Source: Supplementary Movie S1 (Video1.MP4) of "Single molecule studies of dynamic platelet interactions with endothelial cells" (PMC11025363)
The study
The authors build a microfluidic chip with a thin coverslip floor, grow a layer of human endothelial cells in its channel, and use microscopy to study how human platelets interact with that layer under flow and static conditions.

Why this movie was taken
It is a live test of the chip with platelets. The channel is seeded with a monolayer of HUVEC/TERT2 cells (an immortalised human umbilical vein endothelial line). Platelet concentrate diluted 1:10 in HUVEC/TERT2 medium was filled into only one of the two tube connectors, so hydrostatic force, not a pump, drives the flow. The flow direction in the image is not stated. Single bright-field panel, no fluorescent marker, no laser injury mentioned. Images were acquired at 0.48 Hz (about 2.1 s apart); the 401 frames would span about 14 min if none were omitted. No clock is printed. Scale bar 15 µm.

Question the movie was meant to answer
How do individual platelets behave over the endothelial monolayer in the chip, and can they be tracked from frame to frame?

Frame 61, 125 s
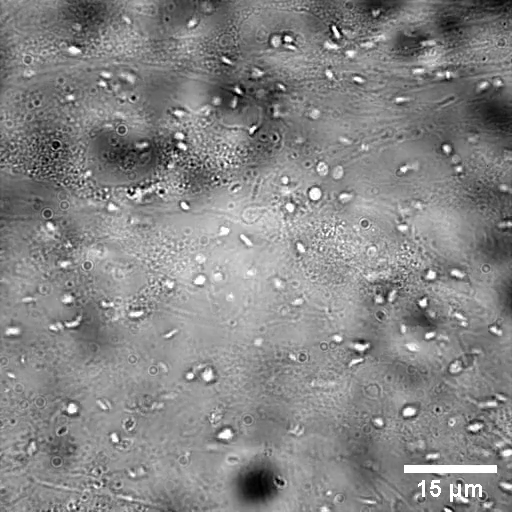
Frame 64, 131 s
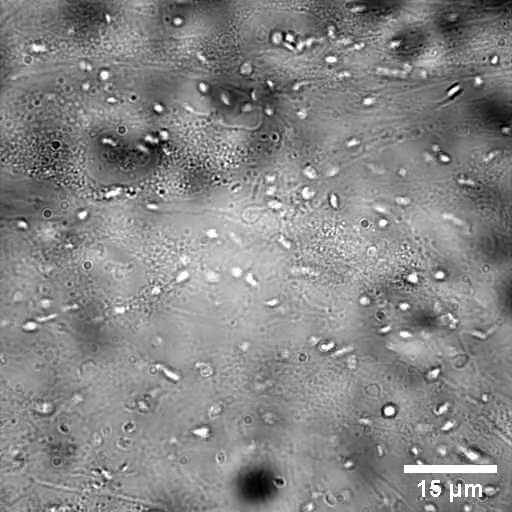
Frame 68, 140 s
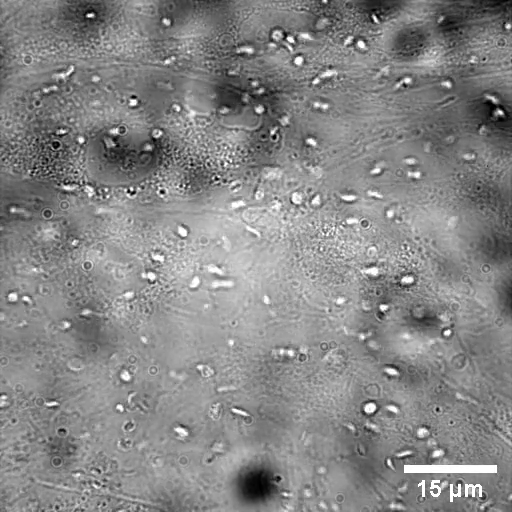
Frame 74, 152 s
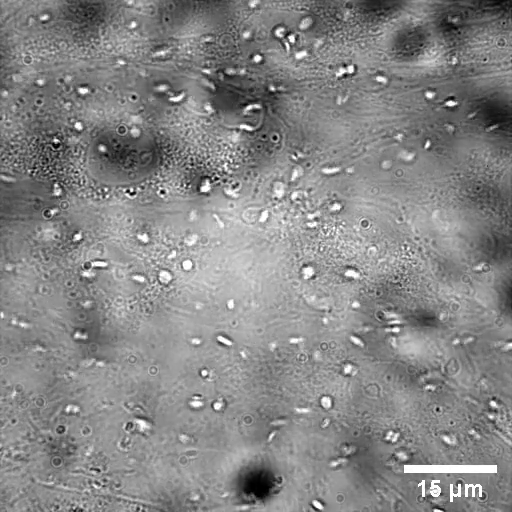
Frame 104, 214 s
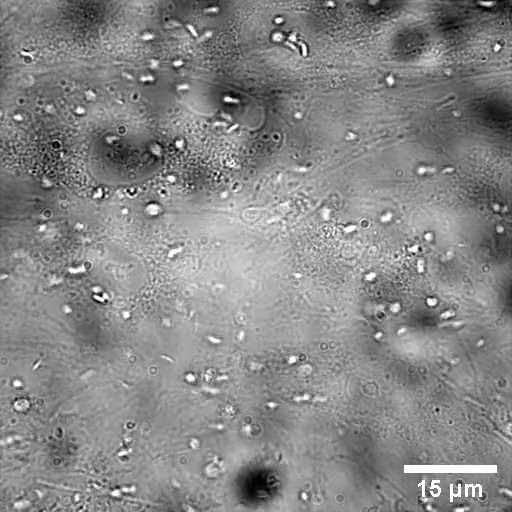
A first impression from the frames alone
The site of the late capture had been visited repeatedly for ten minutes. Seen: the platelet held from about 733 to 833 s sits in a window only about 3 µm long. By eye, a bright compact platelet lies in or within about 1 µm of that window in many earlier close-ups: about 125, 212-214, 237, 260, 308, 319, 333, 356, 423-427, 523-527, 594 and 666 s. With roughly 20 platelets per close-up, random occupancy of so small a window should be much rarer. The notes treat the whole patch as a gathering place; this suggests a much smaller hot spot next to it. Inference: a spot of VWF, P-selectin or exposed matrix could make many short bonds until one platelet arrests, or a bump in the cell could funnel streamlines through a slow pocket. I chose the window after seeing the capture, which inflates the effect.

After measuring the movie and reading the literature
A platelet-holding spot that is rarely empty
At one tiny spot on the endothelial layer, what looked like many separate platelet visits is better described as near-continuous occupancy, probably by one or a few loosely held platelets that drift in and out of focus, although whether it is the same platelet throughout could not be proven.

What could not be shown comes first. The movie has no stain, bead control or blocker, so the cause of retention is untested. One identity was tested and holds only under loose linking: at 4, 5 and 6 px per step the longest runs are 97, 141 and 224 frames, all ending at frame 340, before the late hold begins at 352; only 7-8 px joins frames 1 to 401 (controls at most 71). This concerns one site in one movie.

The first reader saw a platelet held from 733 s and noticed that bright platelets had often been there before. That enrichment is real. Before the hold, the window was occupied in 42-76% of frames, against about 25% for streamline windows, and 0 of 71-72 matched it. Drift and repeated frames are excluded. It is not unique: 0.4-2.7% of field windows equal or exceed it, and four other spots also retain objects.

'Visited repeatedly' is the weaker part. All 15 listed frames have an object within 15 px, but so do about 93% of frames. The longest stretch without any detection there is 6 frames; a near-stationary object is present in 57% of frames against 5% at controls. A kymograph shows a wandering near-vertical trace crossed by passing platelets. In five examples a pale ring and a bright body appear to convert into each other in place; these were picked by eye, not scored blind. Slow objects are more often single than independent arrivals predict (60% against 35%), which a spot with room for one would also give, and 35% of frames had none by the strict criterion.

The best reading is a small spot that holds one platelet, or a few in succession, nearly continuously. Hand-overs are quite possible: eight long dwells precede the capture, and a bright platelet arrives at frames 97-102. Whether the 733 s event is a new arrival is open. The reader's sticky spot survives; many short bonds are not shown; a slow pocket is contradicted because passing platelets do not slow. An upstream move and a short tail suggest a leash, but no tether is demonstrated, and an endothelial protrusion is not excluded.

The source paper reports preferential adhesion at disrupted junctions or stressed cells and shows this field in Supplementary Fig. S2A, without dwell analysis. Platelet tethers anchored on endothelium are known. Video2 holds one loosely similar case without a control. The scale bars of movie and figure disagree by about 1.66, so micrometre values are provisional. Interest is low to modest.

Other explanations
1. Several separate captures at a sticky spot, then a last arrest (first reader; about 20% as clearly separate visits; a few hand-overs are allowed in the best explanation). For: eight dwells of 10 frames or more; paths break at 4-6 px and none of those runs crosses from frame 340 to 352; a bright platelet reaches the spot at frames 97-102; second defocused discs appear near frames 24-27 and 193-199. Against: gaps of at most 6 frames within 15 px, and five ring-to-bright conversions.

2. A bump making a slow pocket (about 5%). Against: passing platelets do not slow (median -8.0 px/frame at x 435-450, against -6 to -10 along the lane). For: y 315-330 has 17 crossings against 5-11 in other bands, but 18 and 14 downstream, so not local.

3. Endothelial bleb, protrusion or debris (about 15%, overlapping with the main reading for the ring phases). For: ring-like for long periods; dark speckled fixed object nearby. Against: in focus its contrast of about 93-108 matches passing platelets' median peak of 93. No platelet stain.

4. Chance or post-hoc window choice (below 2%): 0 of 71-72 streamline windows, on frames before the capture; but the site was chosen after the event and is not the only retention spot.

5. Drift or repeated frames (below 2%): a check.

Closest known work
Nearest: PMC13385270 (opened, passages): platelets form membrane tethers anchored to endothelial cells or leukocytes while the body later detaches. Same: platelet body held by an endothelial leash. Differs: inflamed or stimulated settings and labelled integrin. Left as new: only a single unstained example of prolonged loose retention in very slow flow, tether not demonstrated.

PMC11025363 (source, opened): same field; preferential adhesion near stressed cells or junctions, no long-term retention at one spot.

PMC8652131 (opened, passages): platelets recruited by VWF strings on HUVEC; stimulated, fixed endpoint.

PMC3612042 (opened, passages): ULVWF strings anchored to HUVEC, said to initiate platelet adhesion; no live dwell in the passages read.

Other search hits were not opened.

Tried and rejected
Slow pocket: 1,608 passing tracks show no slowing. Local convergence: busy lane continues downstream. Other dark nucleus at upper left as the site: no late capture there. One identity by automatic linking: only at 7-8 px steps, not 4-6 px. New arrival against settling at 733 s: not resolved by eye. Literature searches for repeated tethering or hot spots: no match.

